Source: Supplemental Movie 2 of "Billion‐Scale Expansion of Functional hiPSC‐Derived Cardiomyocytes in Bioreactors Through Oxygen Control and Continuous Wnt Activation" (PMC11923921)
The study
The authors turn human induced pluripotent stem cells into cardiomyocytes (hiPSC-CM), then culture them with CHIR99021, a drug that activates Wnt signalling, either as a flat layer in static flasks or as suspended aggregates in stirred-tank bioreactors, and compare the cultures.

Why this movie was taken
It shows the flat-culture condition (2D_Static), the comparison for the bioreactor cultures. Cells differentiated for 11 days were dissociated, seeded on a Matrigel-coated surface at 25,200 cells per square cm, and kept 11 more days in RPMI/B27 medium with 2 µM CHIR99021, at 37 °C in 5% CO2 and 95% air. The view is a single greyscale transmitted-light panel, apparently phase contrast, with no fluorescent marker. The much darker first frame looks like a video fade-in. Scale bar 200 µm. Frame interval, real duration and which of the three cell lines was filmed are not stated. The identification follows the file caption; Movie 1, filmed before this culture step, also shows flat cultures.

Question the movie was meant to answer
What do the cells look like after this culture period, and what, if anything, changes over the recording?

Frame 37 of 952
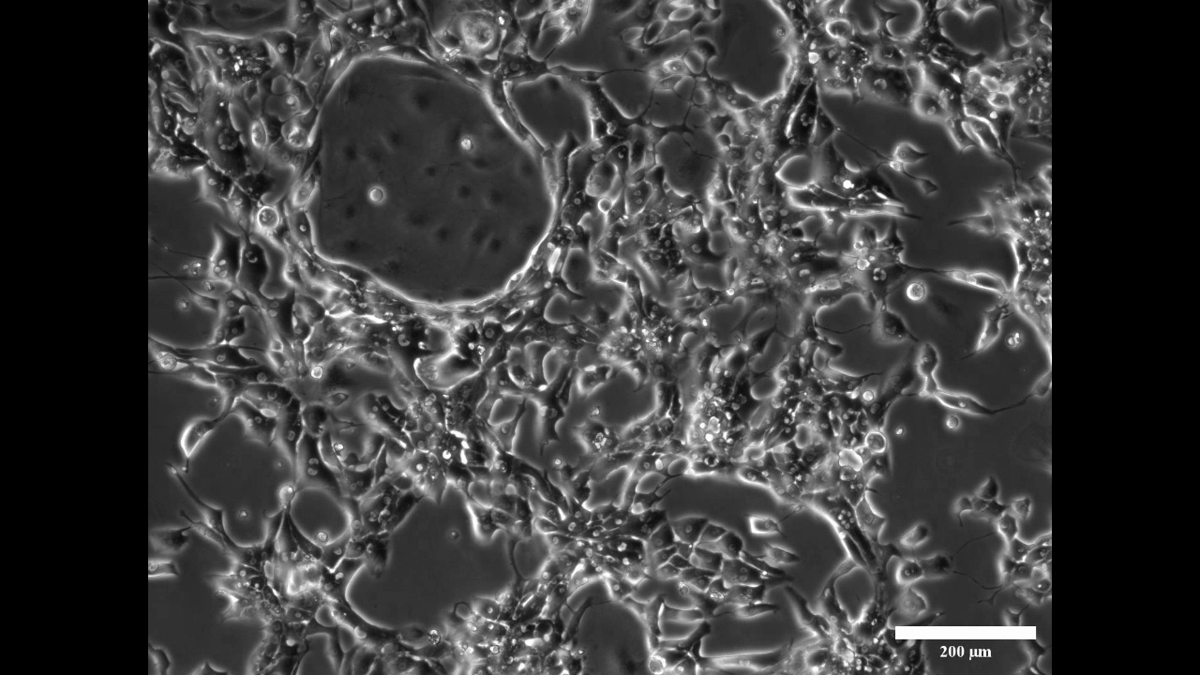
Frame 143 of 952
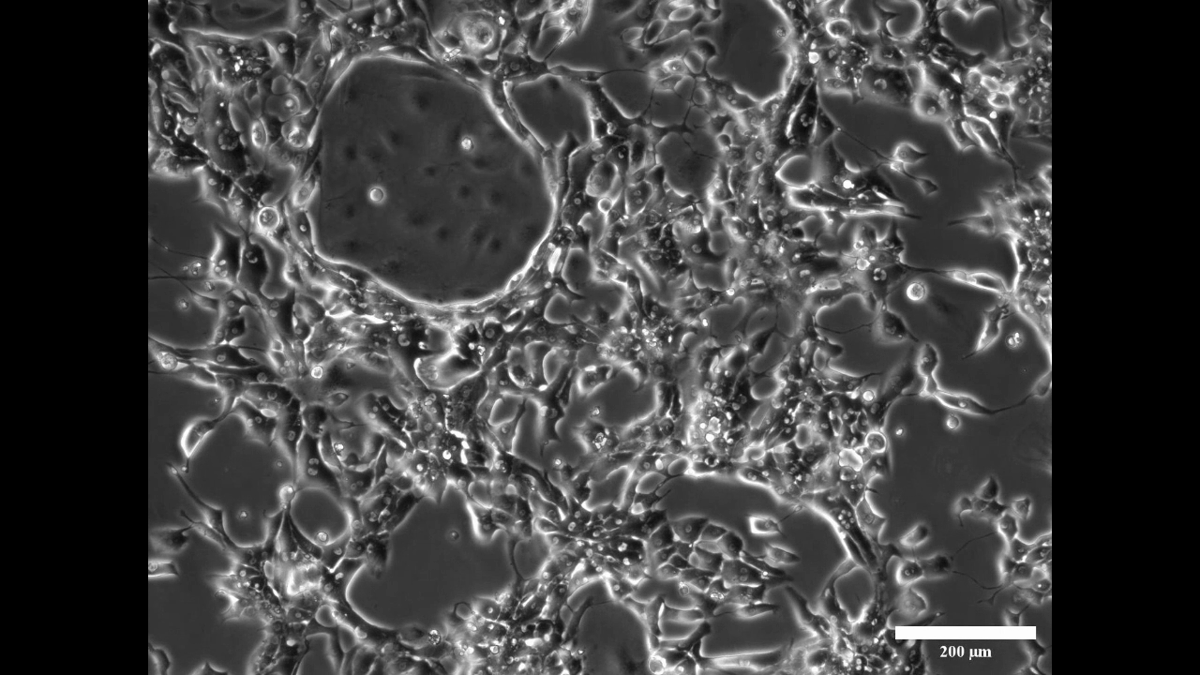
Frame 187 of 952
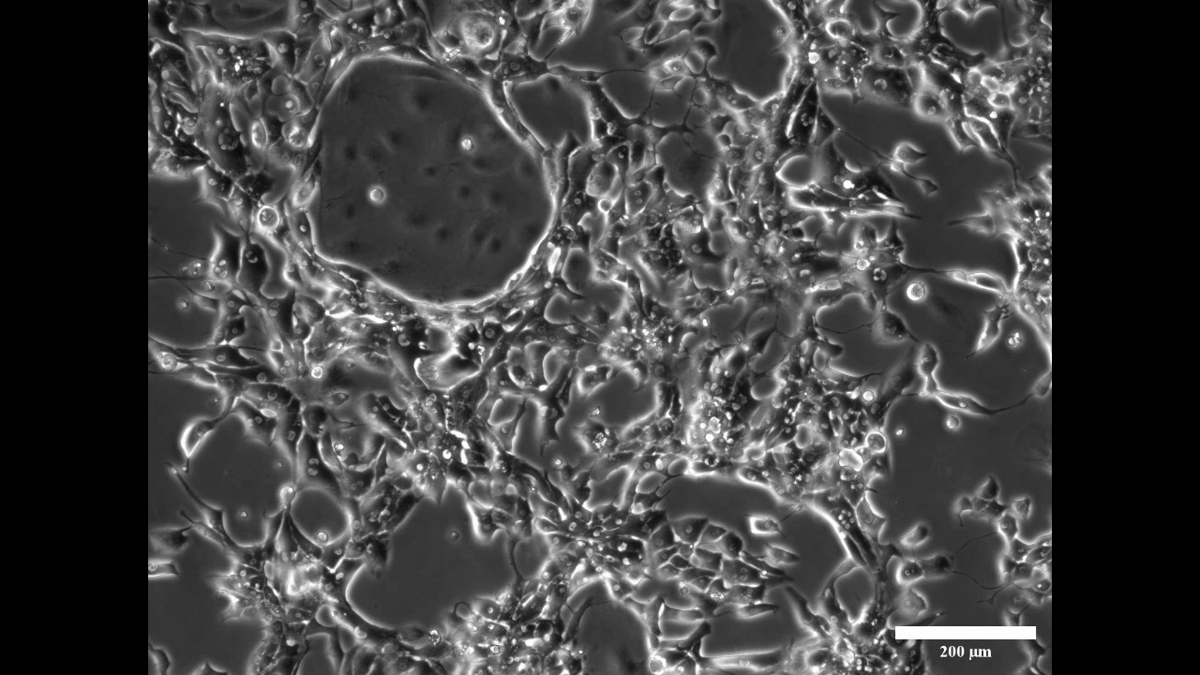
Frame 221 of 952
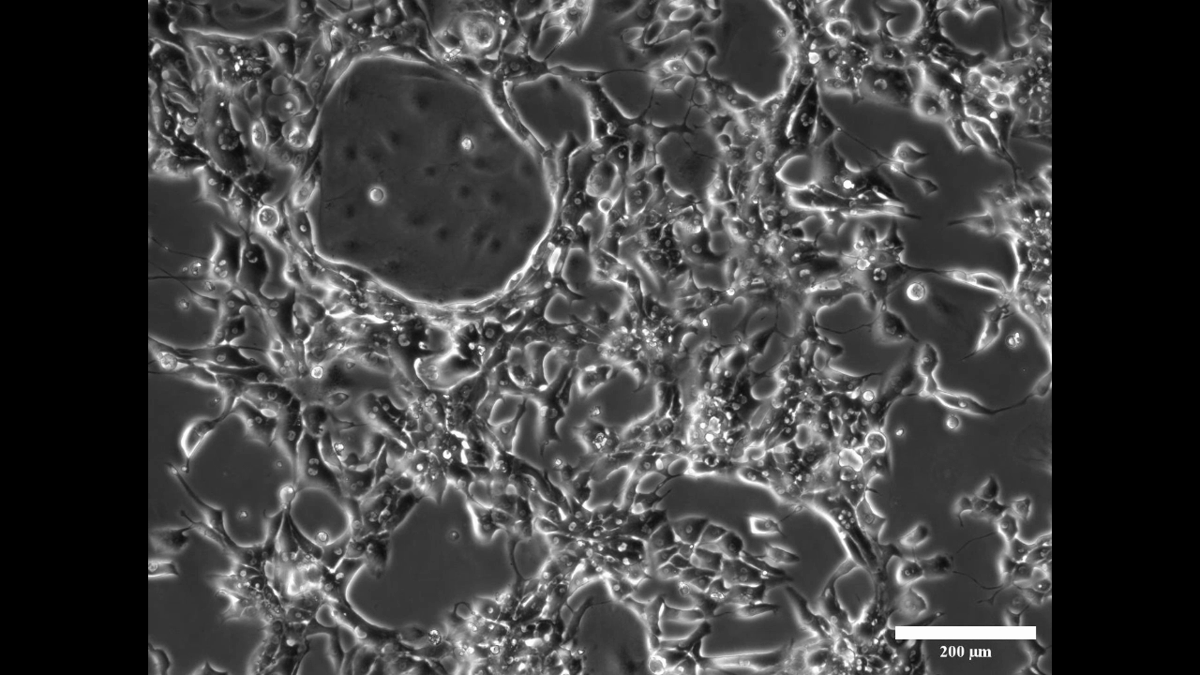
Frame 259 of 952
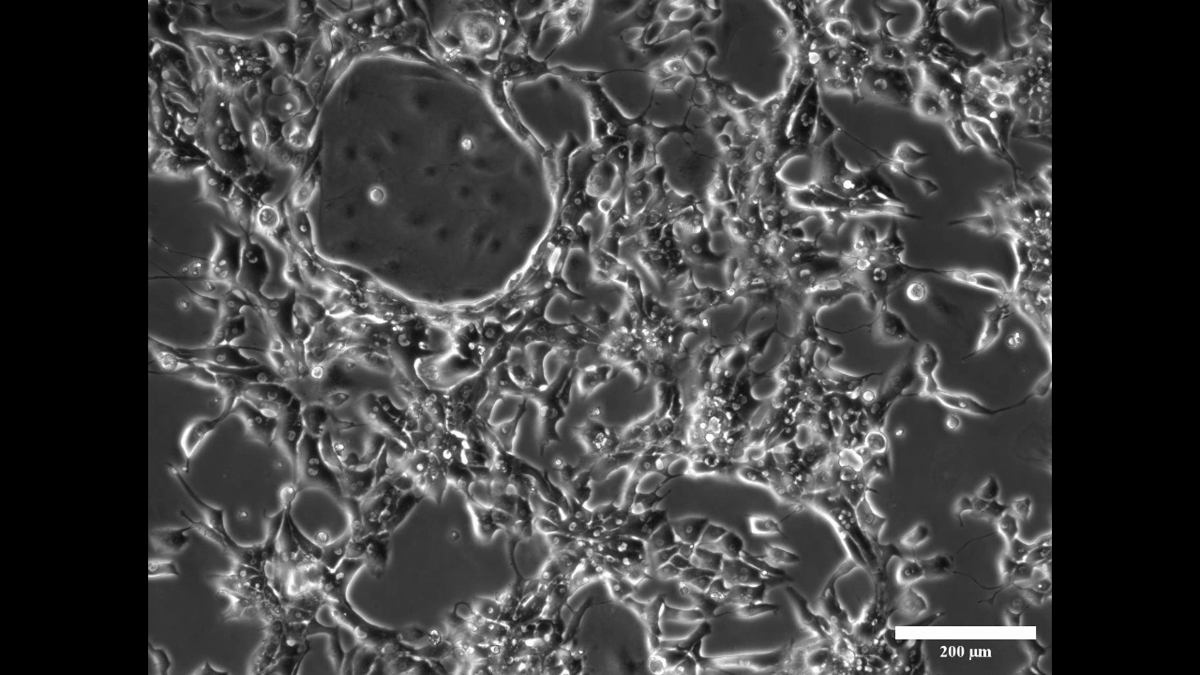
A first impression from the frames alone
Evenly scattered dark patches occur only inside the large space, so it may hold a very flat non-beating colony or a fluid-filled dome rather than bare surface. Seen: many diffuse, oval, similar-sized dark patches lie fairly evenly across the interior, together with faint streaks near the rim. The lower opening and the broad sparse area look smooth at the same contrast. The patches keep their positions through all beats while the rim beside them moves by about 1.5 µm. Confinement to one compartment argues against general surface residue, which should appear in the other openings too. Inference: the patches could be nuclei or thick centres of a thin epithelial- or endothelial-like sheet. They could also be out-of-focus cells on a raised, fluid-filled dome, because epithelial sheets that pump fluid are known to lift off a dish as domes with smooth round rims. Either would be a contaminating lineage that persists in the Wnt-activated flat culture and shapes the cardiomyocyte network around it. Pitted Matrigel or residue remains possible.

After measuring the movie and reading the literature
A flat, non-beating cell patch among beating cells
The largest "empty" space in this one view of beating heart cells probably is not empty: its 18-20 faint dark spots, which do not move with the beat, look like the centres of extremely thin spread cells, whose identity the movie cannot tell.

Two parts of the first reader's claim do not stand. The dark spots are not confined to the large space: lone flat objects with dark centres lie in about four smaller gaps. And the "even" scatter is weak: spots keep at least about 28 µm apart, but beyond that their spacing is not clearly different from random (p = 0.14-0.20 at three of four thresholds). My own first test had suggested more.

What does stand is that 18-20 spots are really there in one space of 86,300 µm². Their contrast is far above noise and constant through the movie. The same detector finds 2 hits in bare parts of other openings where 8-12 would be expected. They drift with the sample, not with the burnt-in scale bar, so they are not dust in the optics. None of 12 testable spots moves with the beat: fitted motion is 0.01-0.05 µm, like debris in a bare gap (0.02), while artificial beats of 0.2 µm were recovered in all 12. Most of the rim moves 0.30-0.68 µm on the same measure, but the left rim only 0.09, so lack of motion says "not visibly contracting", not "not muscle".

The best reading is a patch of very thin, widely spread cells, about 75%. It rests on spot size, bright flanks, fine lines between some spots and the similar lone objects elsewhere. There is no stain and no complete cell outline, and the interior is as dark as bare dish. Pitted or cracked coating remains the main rival (15%). A fluid-filled dome is unlikely (7%), with no steady rim-to-centre brightness gradient and fine lines in focus, but there is no focus series. Non-contracting flat cardiomyocytes are a real alternative within the flat-cell reading.

The pattern did not repeat in the one other flat-culture movie, although that movie has quiet smooth-rimmed islands with different contents.

In the text searched, Figures 1, 2, 4 and 6, and the supplement text, the paper does not mention or picture such a patch. Its cytometry leaves room for one: about 10% troponin-negative cells in this condition, and more than half in one line. Non-contractile fibroblast-, mural- or endothelial-like companions are already known (PMC11094004). What is left as new is only this appearance, in one field. Lineage, origin and any effect on the muscle network are untested; nuclear, troponin, E-cadherin and CD31 stains, a focus series and a cell-free coated dish would settle it.

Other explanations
1. Pitted or wrinkled Matrigel or residue, about 15%. For: branched crack-like lines, no beat motion, brightness equal to bare dish, spacing compatible with randomly placed separate bodies. Against: bare gaps are smooth (2 hits where 8-12 expected); spot size suits cells. The deciding control, a cell-free coated dish, is not in the paper.
2. Fluid-filled dome, about 7%. For: round smooth rim; dome cells are highly stretched (PMC10690596). Against: medians are 52-57 from 11 µm inwards, with no steady gradient but a modest bump at 57-91 µm that coincides with the zone of bright flanks; fine lines in focus. The round-body sharpness test is weak: slopes 28 and 43 inside against one clean outside value, 41. No focus series.
3. Very flat, non-contracting cardiomyocytes, about 20% (a subset of the 75% flat cells). For: CHIR cultures lose sarcomeres, shown by the paper in aggregates only. Against: neighbours under the same drug beat and are thick.
4. Camera dust, compression or floating debris, about 1%. Against: shared drift and constant positions. A floating out-of-focus particle near (485,145) is present and makes rings, unlike the spots.

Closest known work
Nearest: PMC11094004 (opened, passages). Same: hiPSC cardiomyocyte cultures carry non-contractile adherent cells, mostly SM22+ fibroblast/mural with few endothelial. Differs: no flat smooth-rimmed patch described, no CHIR expansion.
PMC10244346 (opened, passages). Same: unlabelled images separate compact, domed cardiomyocyte cords from other cells. Differs: non-cardiomyocytes said to have no obvious pattern; day-12 differentiation.
PMC8370973 (opened, passages). Same: muscle gathers into connected aggregates beside epicardial-like cells. Differs: deliberate, stained co-culture.
PMC10690596 (opened, passages): stretched cells in epithelial domes; bears on the dome rival only.
PMC6831300 and PMC13270429 (opened, passages): no such patch in the passages read.
Left as new: only the appearance, about 19 dark-centred spots in one smooth-rimmed quiet space after CHIR expansion.

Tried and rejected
Automatic segmentation of all gaps merged them with bordering cells; replaced by hand-drawn bare polygons. The raw count of 27 was reduced to 18-20. My first spacing test (p = 0.01) was too generous: it weakens to p = 0.14-0.20 at three of four thresholds with a larger exclusion distance, so I withdraw "evenly spaced beyond random". The reversed-waveform null failed as a significance test because it is periodic; debris baseline and injected motion are used instead. Most round-body sharpness fits locked on to neighbouring cells. One of two cell sites gave no beat autocorrelation (-0.19 at (700,350)), where a non-periodic object moves. Movie 1 islands as precursors: contents differ and cells are dissociated in between.

